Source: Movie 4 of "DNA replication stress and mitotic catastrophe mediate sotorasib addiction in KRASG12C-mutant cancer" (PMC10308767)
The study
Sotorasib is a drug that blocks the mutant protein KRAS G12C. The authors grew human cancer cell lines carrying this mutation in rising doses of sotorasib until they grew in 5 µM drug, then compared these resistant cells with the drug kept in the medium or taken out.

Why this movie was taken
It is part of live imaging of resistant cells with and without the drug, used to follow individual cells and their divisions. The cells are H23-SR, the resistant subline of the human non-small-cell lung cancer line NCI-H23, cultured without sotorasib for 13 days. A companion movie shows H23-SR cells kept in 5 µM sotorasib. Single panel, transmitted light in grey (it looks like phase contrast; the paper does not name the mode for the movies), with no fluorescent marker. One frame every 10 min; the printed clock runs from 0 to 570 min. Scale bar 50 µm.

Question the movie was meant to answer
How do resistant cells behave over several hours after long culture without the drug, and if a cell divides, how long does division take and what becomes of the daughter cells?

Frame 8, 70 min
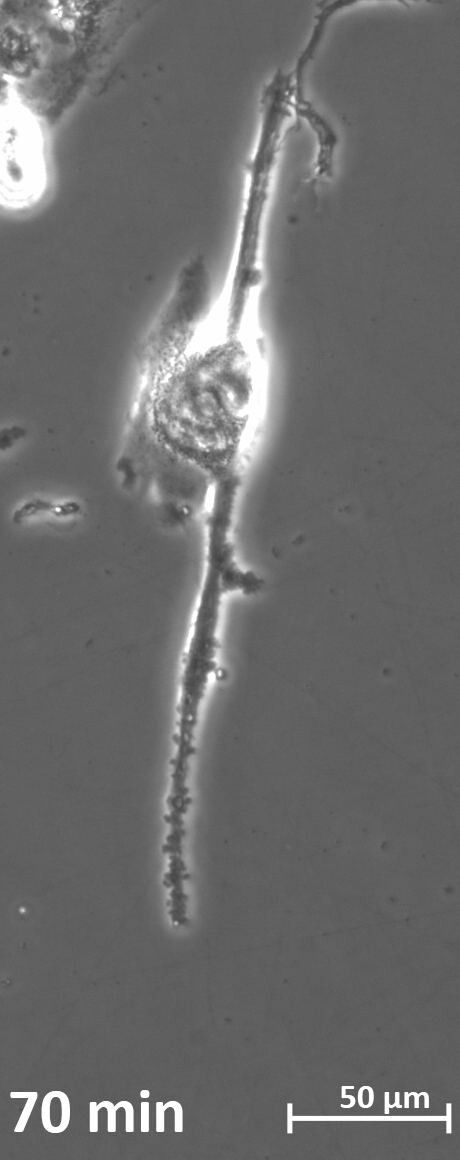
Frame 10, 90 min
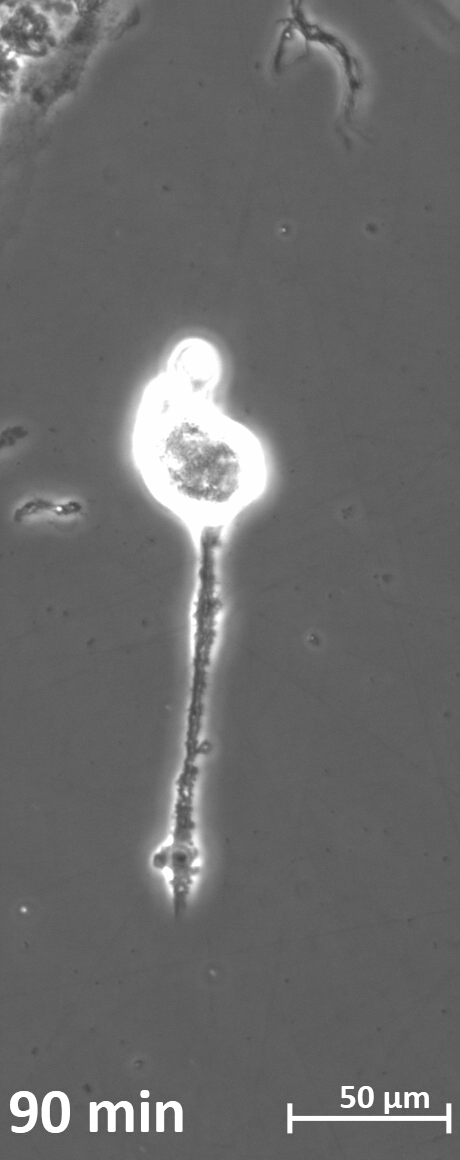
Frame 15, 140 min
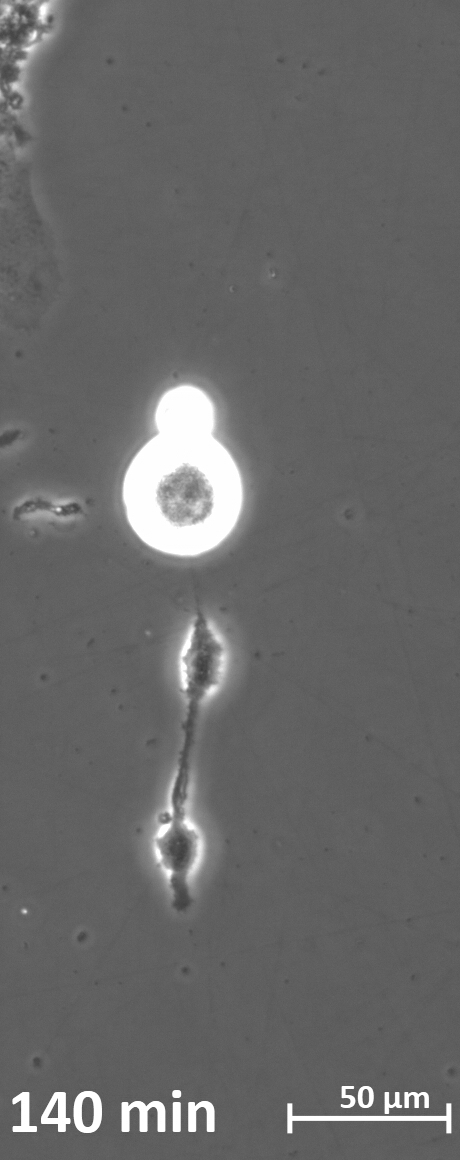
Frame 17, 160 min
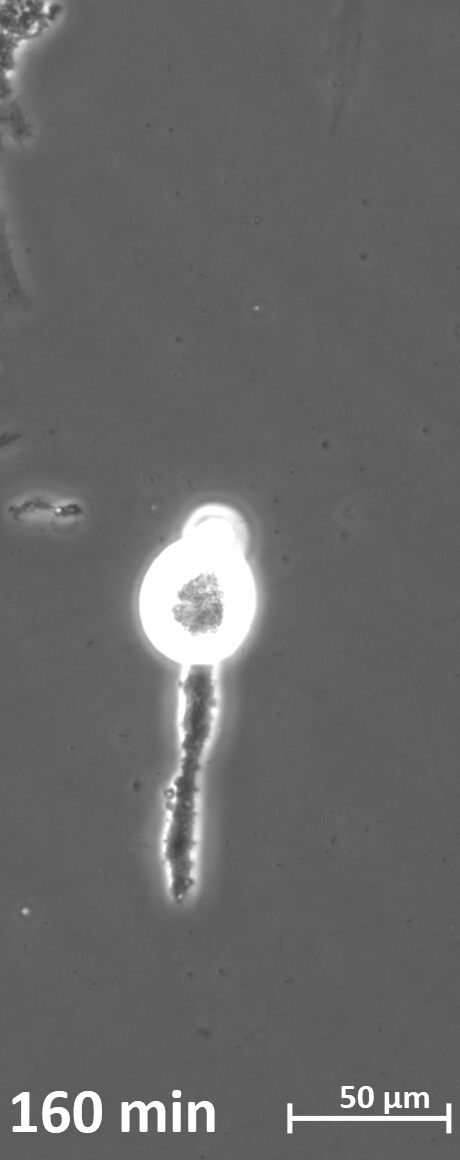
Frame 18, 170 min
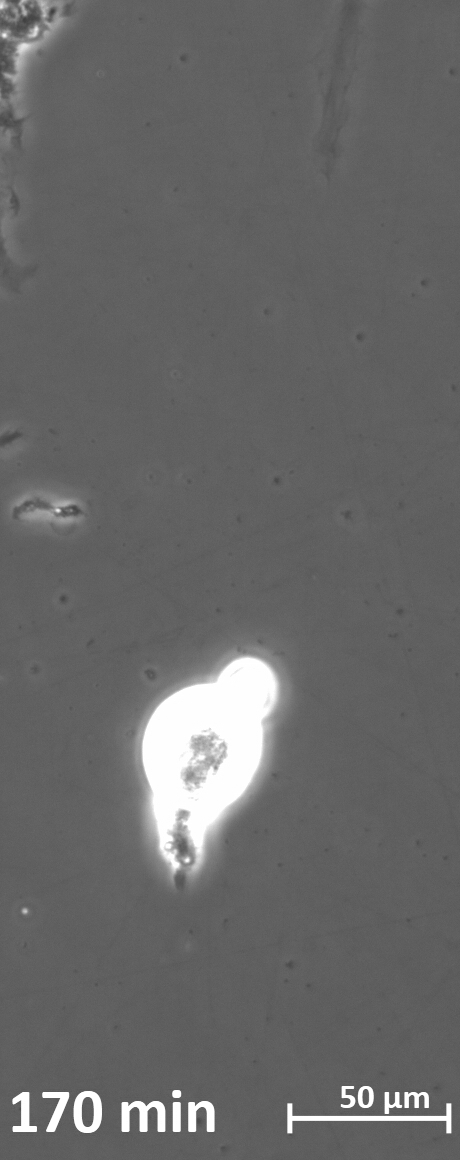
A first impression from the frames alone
The process pearls to a near-invisible thread, refills to a continuous shaft, then is absorbed into the body. Seen: the shaft is continuous at 90 min. By 110 min it is two swellings on a thread, and at 130-140 min the gap next to the body is barely visible. At 160 min it is again a thick, rough shaft meeting the body, and by 170 min it has merged with it. Known: pearling follows high membrane tension or a weakened cytoskeleton, and often ends in severing. Inference: tension fell or cytoplasm flowed back, so a cell apparently rounding for mitosis recovered a distal cytoplasmic reservoir. The swelling nearer the body had already lengthened by 140 min, so recovery may have begun in the process itself. The background does not mention reversible pearling.

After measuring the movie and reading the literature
Rounded cancer cell's beaded arm becomes continuous again
In one unlabelled cancer cell that had rounded up, apparently to divide, a long anchored arm thinned to beads on a thread for about 40 minutes, became a continuous shaft again without visibly breaking, and the cell body then moved along it to the anchor.

What could not be tested comes first. There is no DNA, membrane, actin or cytoplasmic label, and frames are 10 min apart. Mitosis is inferred; tension and the source of material in the arm are untested. The claim concerns one arm of one cell.

A cell that rounds up to divide usually stays tied to its old footholds by thin fibres. This drug-withdrawn H23-SR cell kept an arm of about 110 um. It is even at 80-90 min, beaded at 100 min, beads on a thread through 130 min, recovering at 140 and continuous by 150 min. The reader's sequence is therefore real, with both transitions a frame early. Drift is about 2 px and no frame repeats (6).

The thread persists: in the nearly empty gap it is 7 and 12 background SDs dark at 130 and 140 min (21). Severing with regrowth is unlikely, though a brief break between frames cannot be excluded.

Did cytoplasm flow back? Apparent arm volume rises between 120 and 150 min at nearly constant length under all five width definitions, but by anything from 1.14 to 1.82 times (38). Against body-to-arm flow, the zone beside the body stays thin until 150 min while both bead zones gain. Round beads flattening along the thread would also look like a gain. I put backflow at about 0.4. From 150 to 160 min, widening matches simple shortening (21).

'Absorbed into the body' is misleading. The tip stays within about 10 um while the body travels about 82 um to it from 140 to 170 min (21, 30). The cell then splits into three parts at about 200 min (12).

The sequence appears in 0 of 3 companion movies and 0 of 6 other roundings, only three of which had a long arm (13, 14, 31, 40, 41). Movie 2 offers a beaded arm without thread or refill. This cell's own upper arm vanished between frames without visible pearling. No link to drug withdrawal can be drawn.

The paper uses the movie for mitotic timing and daughter death. Viewed text, legends, Fig. 2 and Fig. 4 do not describe the arm (10, 15-17, 32, 33). Fig. S5, the relevant H23-SR strip, could not be opened despite two attempts (34, 39).

Nearest known work is PMC7614879, where Ras-ERK snaps mitotic retraction fibres that otherwise guide respreading (22). PMC9950420 shows tension-driven swellings that can shrink back (35). What remains new is that a whole arm pearls, stays joined, recovers and is followed to its anchor: a modest single case of known kinds of behaviour.

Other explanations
(a) Beads that were tall and round flattened and spread back along the thread, with little or no new material: about 0.3. For: the weaker rise by halo spacing and footprint; bead zones change before the body-side gap (38). Against: half-depth volume rises 1.75x, though the circular-section assumption would exaggerate exactly this case.
(b) Local regrowth of cytoskeleton, side spreading or water uptake in the arm: about 0.2. For: the proximal bead roughens and lengthens at 140 min. Untested.
(c) Severing then a new protrusion: about 0.05. Against: thread at 7-12 SD, same line, beads and side knob persist (1, 2, 21). Frames are 10 min apart, so a brief break and rejoining cannot be excluded.
(d) Constant shaft hidden by focus or halo: about 0.05. Against: beads, debris and tip are sharp; footprint CV quadruples. Halo does hide several um beside the body.
(e) Shortening alone: explains 150-160 min (width 4.43 to 5.35, predicted 5.24; 21), but not renewed continuity at 140-150 min.
(f) Interphase rounding or early death rather than mitosis: possible without DNA label; the split at 200 min argues against it.

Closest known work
Nearest, passages opened: PMC7614879 (22). Oncogenic Ras-ERK severs mitotic retraction fibres through contractility; normal cells respread along them. Same: mitotic tether, Ras-ERK setting, tether guides exit. Differs: thin fibres and severing, not pearling then recovery.
PMC9950420, passages opened (35). Tension steps pearl membrane tubes and retraction-fibre swellings can shrink back. Same: reversible swellings on a tethered tube. Differs: far smaller structures, not a rounded cell's arm.
PMC7619237, passages opened (23). Very elongated cells keep processes in mitosis. Differs: no pearling in passages read.
PMC7423972, passages opened (36). Rounding pressure rises into metaphase and falls at anaphase; some cells keep a thin basal process. No pearling in passages read.
PMC11790904, abstract only (24). Process tension drives soma movement in neurons, not mitosis.
Left as new: the sequence pearls, persistent thread, continuous shaft, travel to anchor in a whole arm of about 110 um, in one cell.

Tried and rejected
Fixed-threshold width script failed on frame 18 and undercounted (11). First path trace went around a bead at 110 min (21); a check repeats it with a fitted axis. My earlier single figure of about 1.8x volume is replaced by the range 1.14-1.82x. Body area is no test of transfer: expected change is too small, and area falls 1348 to 1264 um2 at 130-150 then rises to 1485 when the arm merges (30). Slow mitosis as cause not supported: about 110 min here against roughly 100-140 min in Movie 3 (7, 14). Drift and repeated frames excluded (6).

